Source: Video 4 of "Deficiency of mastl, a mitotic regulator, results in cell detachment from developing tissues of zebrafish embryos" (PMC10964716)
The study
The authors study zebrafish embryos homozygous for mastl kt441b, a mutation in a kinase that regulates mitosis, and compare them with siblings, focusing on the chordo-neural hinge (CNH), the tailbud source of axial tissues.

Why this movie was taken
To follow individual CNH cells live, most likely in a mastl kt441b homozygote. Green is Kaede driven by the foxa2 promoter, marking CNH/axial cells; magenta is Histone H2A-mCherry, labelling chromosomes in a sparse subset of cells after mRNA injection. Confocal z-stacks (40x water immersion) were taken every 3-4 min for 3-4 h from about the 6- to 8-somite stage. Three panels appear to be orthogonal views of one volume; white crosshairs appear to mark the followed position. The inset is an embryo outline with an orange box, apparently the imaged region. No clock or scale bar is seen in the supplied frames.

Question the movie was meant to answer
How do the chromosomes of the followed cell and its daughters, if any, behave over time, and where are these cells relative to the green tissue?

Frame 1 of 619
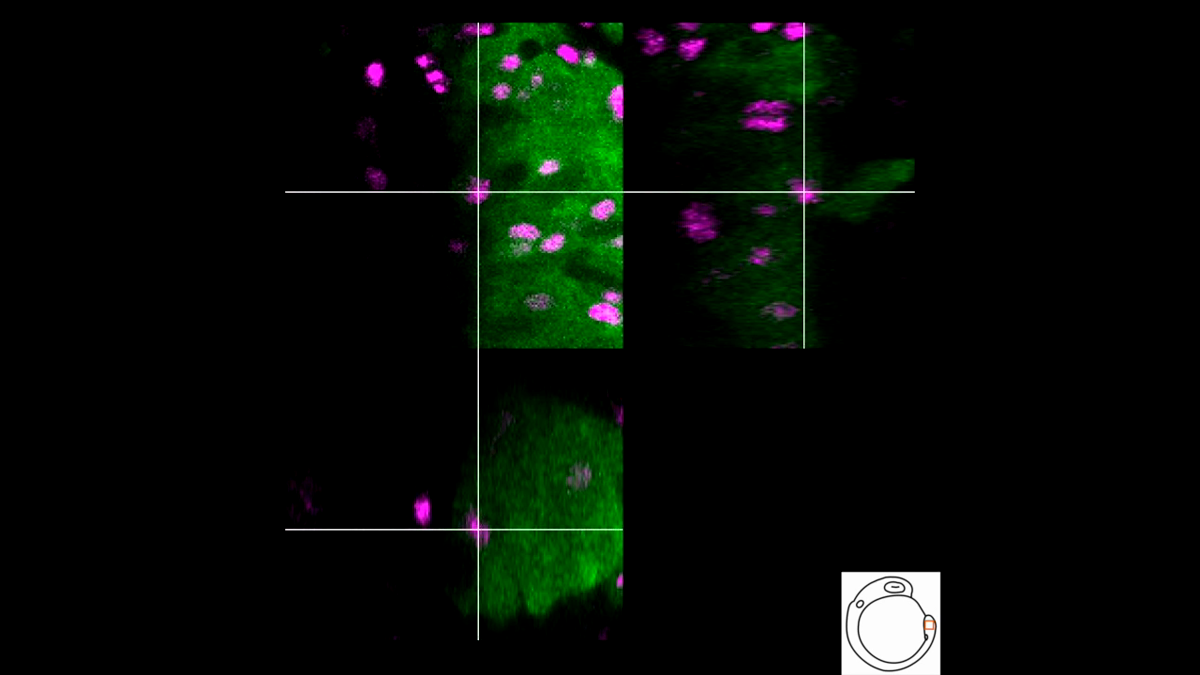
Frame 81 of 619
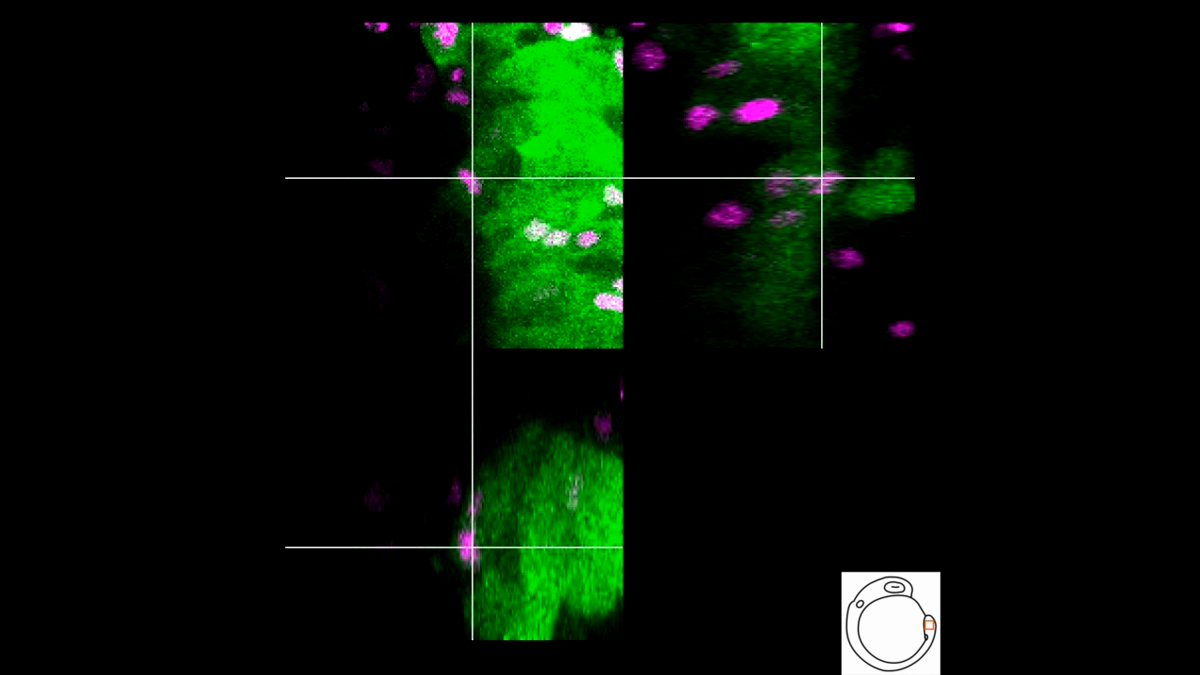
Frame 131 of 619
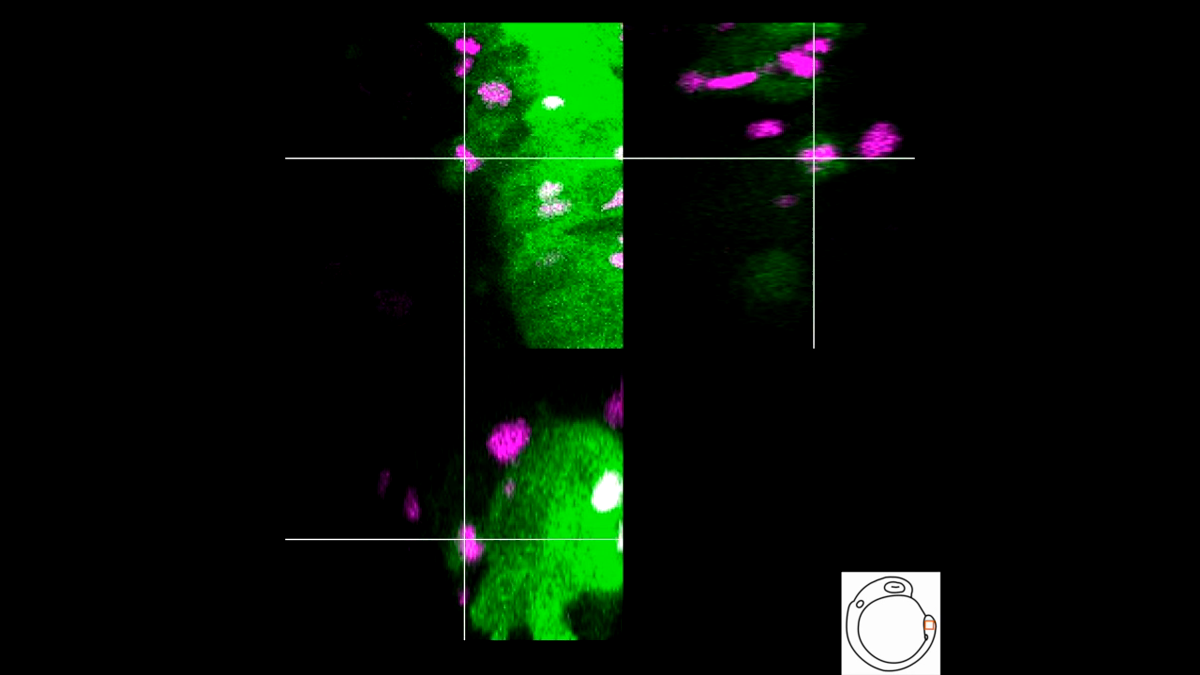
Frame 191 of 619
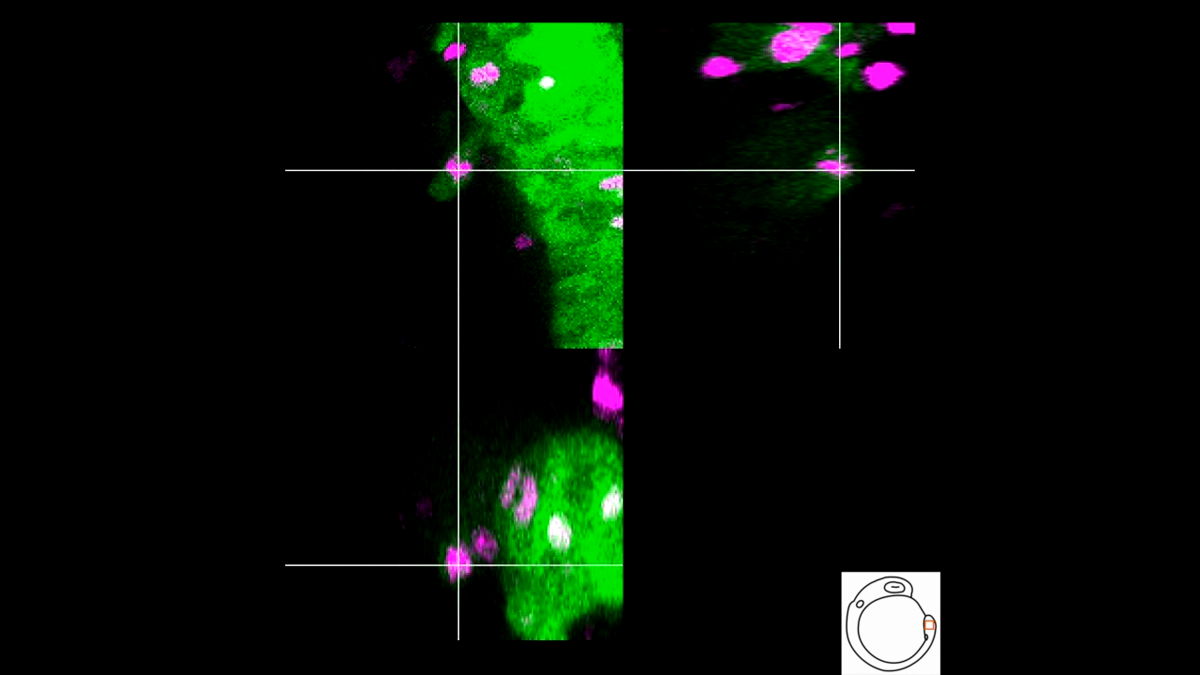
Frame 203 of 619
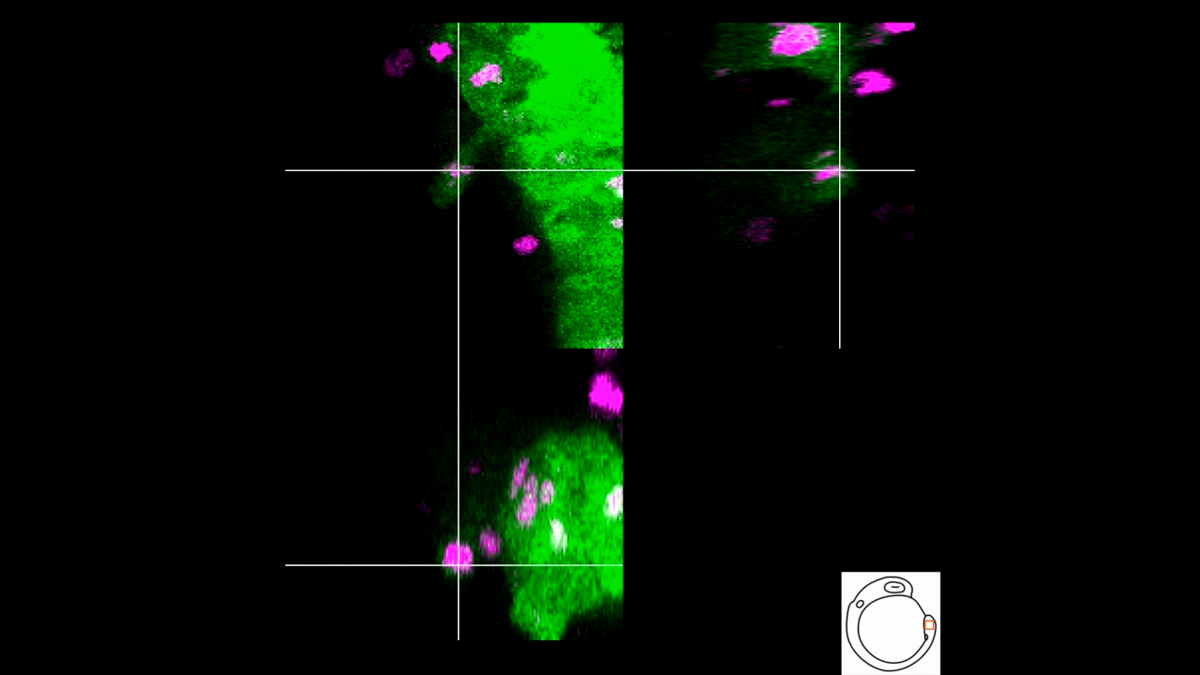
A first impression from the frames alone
A weakly foxa2-Kaede-positive cell leaves the CNH margin, probably divides outside it, and the daughter at the crosshairs never joins the notochord stack. Frames show the chromatin at the domain edge at the start, then outside it across a widening Kaede-poor gap. After two Kaede halos part (231-281), the crosshair cell nears and leaves the border repeatedly without gaining dense Kaede or a flattened, stacked nucleus. Known: floor plate and hypochord cells can lie beside the notochord, so this may be a normal border fate. Inference: alternatives are loss of midline fate, or exclusion of a cell damaged in mitosis. Departure precedes the probable anaphase, so faulty segregation itself cannot have caused the exit, although an already abnormal mitosis could have.

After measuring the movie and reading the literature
Dividing tail-bud cell leaves tissue, one daughter returns to edge
In one movie of a fish embryo, probably lacking a mitosis kinase, one cell with already clumped chromosomes slips out of the tail's axial tissue, divides just outside it, and one of its two daughters comes back to the tissue edge; the paper already shows this cell.

What could not be tested comes first. There is no membrane or fate marker, no raw stack, and no second movie of the crosshair daughter. The count is one mother and two daughters in one embryo.

Cells of the chordo-neural hinge (CNH) usually stay in the tissue while dividing. This one does not. At the start it sits at the dim green edge with clumped chromatin. A score for the green path between cell and dense tissue is 0.89-1.0 in XY until acq 19 (frame 181) and 0.59 by frame 201. In XZ it falls from 0.78-1.0 to 0.51-0.73 by acq 17-19. YZ disagrees: it is low while the cell is still joined and jumps between frames, so it is no use for this. Chromatin is plate-like by about frame 81, in two clumps by 211-231, and the halos part by 261. Exit therefore comes before chromosome splitting, in a cell already looking mitotic.

The 111 and 211 reframings do not change the authors' track, since Video 5 has the same positions through acq 23. It is the same recording, so this is no independent proof of identity.

The daughters differ. In Video 5 one is isolated in XY (0-0.26) to the end, although the other planes give occasional high scores. In Video 4 the other returns to the dense border at frames 381-451. The first reader says it then leaves again. In XY it does, at 461-471, but in XZ and YZ the score stays 0.75-0.97, so that step is not established. It ends 11-18 px from the half-maximum border in dim green tissue, beside the axis and not out on the flank. No dense Kaede or stacked nucleus was seen; failure to integrate is not proven.

The paper reports the event. Fig. 5D is this lineage, and Supplementary Fig. S3 has its class, two daughters outside the CNH. The authors trace 12 mutant cells to detachment, all in aberrant mitosis, against one non-dividing cell in five siblings. Long mitosis is common in mutants and absent from 10 sibling cells. Photoconversion argues that outside Kaede cells came from the CNH, and foxa2 mRNA mostly returns after decondensation.

The cause is untested. Low E-cadherin during arrested mitosis in fly wing is an analogy. Videos 2 and 3 are one other event, with exit after division, so exit before division repeats in none of the other movies independently. What is left as new is one daughter's renewed contact with the edge, which the last panel of Fig. 5D already suggests.

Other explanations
1. Normal border fate (floor plate, hypochord): about 5%. For: starts at a dim edge, one daughter ends beside the axis. Against: clumped chromatin, isolated sister, and about 52 Kaede cells outside in 3 mutants versus about 5 in 3 siblings, bars read by eye. Needed test, markers: cannot be run. 
2. Tracking swap: about 5% for the mother, 10-15% for the upper daughter after 321, 421 and 521. For: large jumps, no second movie of that daughter. Against: smooth local appearance and the same pairing in Fig. 5D. Needed test, raw stacks: not available. 
3. Never attached: 5-10%. For: YZ scores 0.19-0.62 in acq 1-11 and no membrane marker. Against: XY 0.89-1.0 and XZ 0.78-1.0 over that time, and the authors traced it to the CNH. 
4. Loss of midline fate drives exit: cannot tell. The paper finds foxa2 mRNA mostly absent in condensed detached cells and mostly present after decondensation, which suggests a pause. 
5. A role of MASTL in adhesion outside mitosis: not excluded, raised by the authors.

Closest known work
PMC10964716 (opened): same cell and same reading. Left as new: only the upper daughter's renewed edge contact, and Fig. 5D's 154-min panel already places it there. 
PMC7132200 (passages opened): fly wing cells lower E-cadherin in mitotic rounding and keep it low under colchicine arrest; similar idea of weak adhesion in long mitosis, no detachment in the passages read. 
PMC5025047 (abstract opening only, a check, not opened): Mastl-null mouse cells with misaligned chromosomes and no cytokinesis; no tissue detachment in that text.

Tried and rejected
Repeated leaving of the border: rejected as established, because the acq 47-48 gap is in XY only. Distance to bright Kaede for exit: rejected, the dim edge lies below threshold. YZ path score: rejected as a test, unstable. Nuclear area and elongation: too noisy under the crosshair to judge condensation. Absolute Kaede comparison: display gain differs.

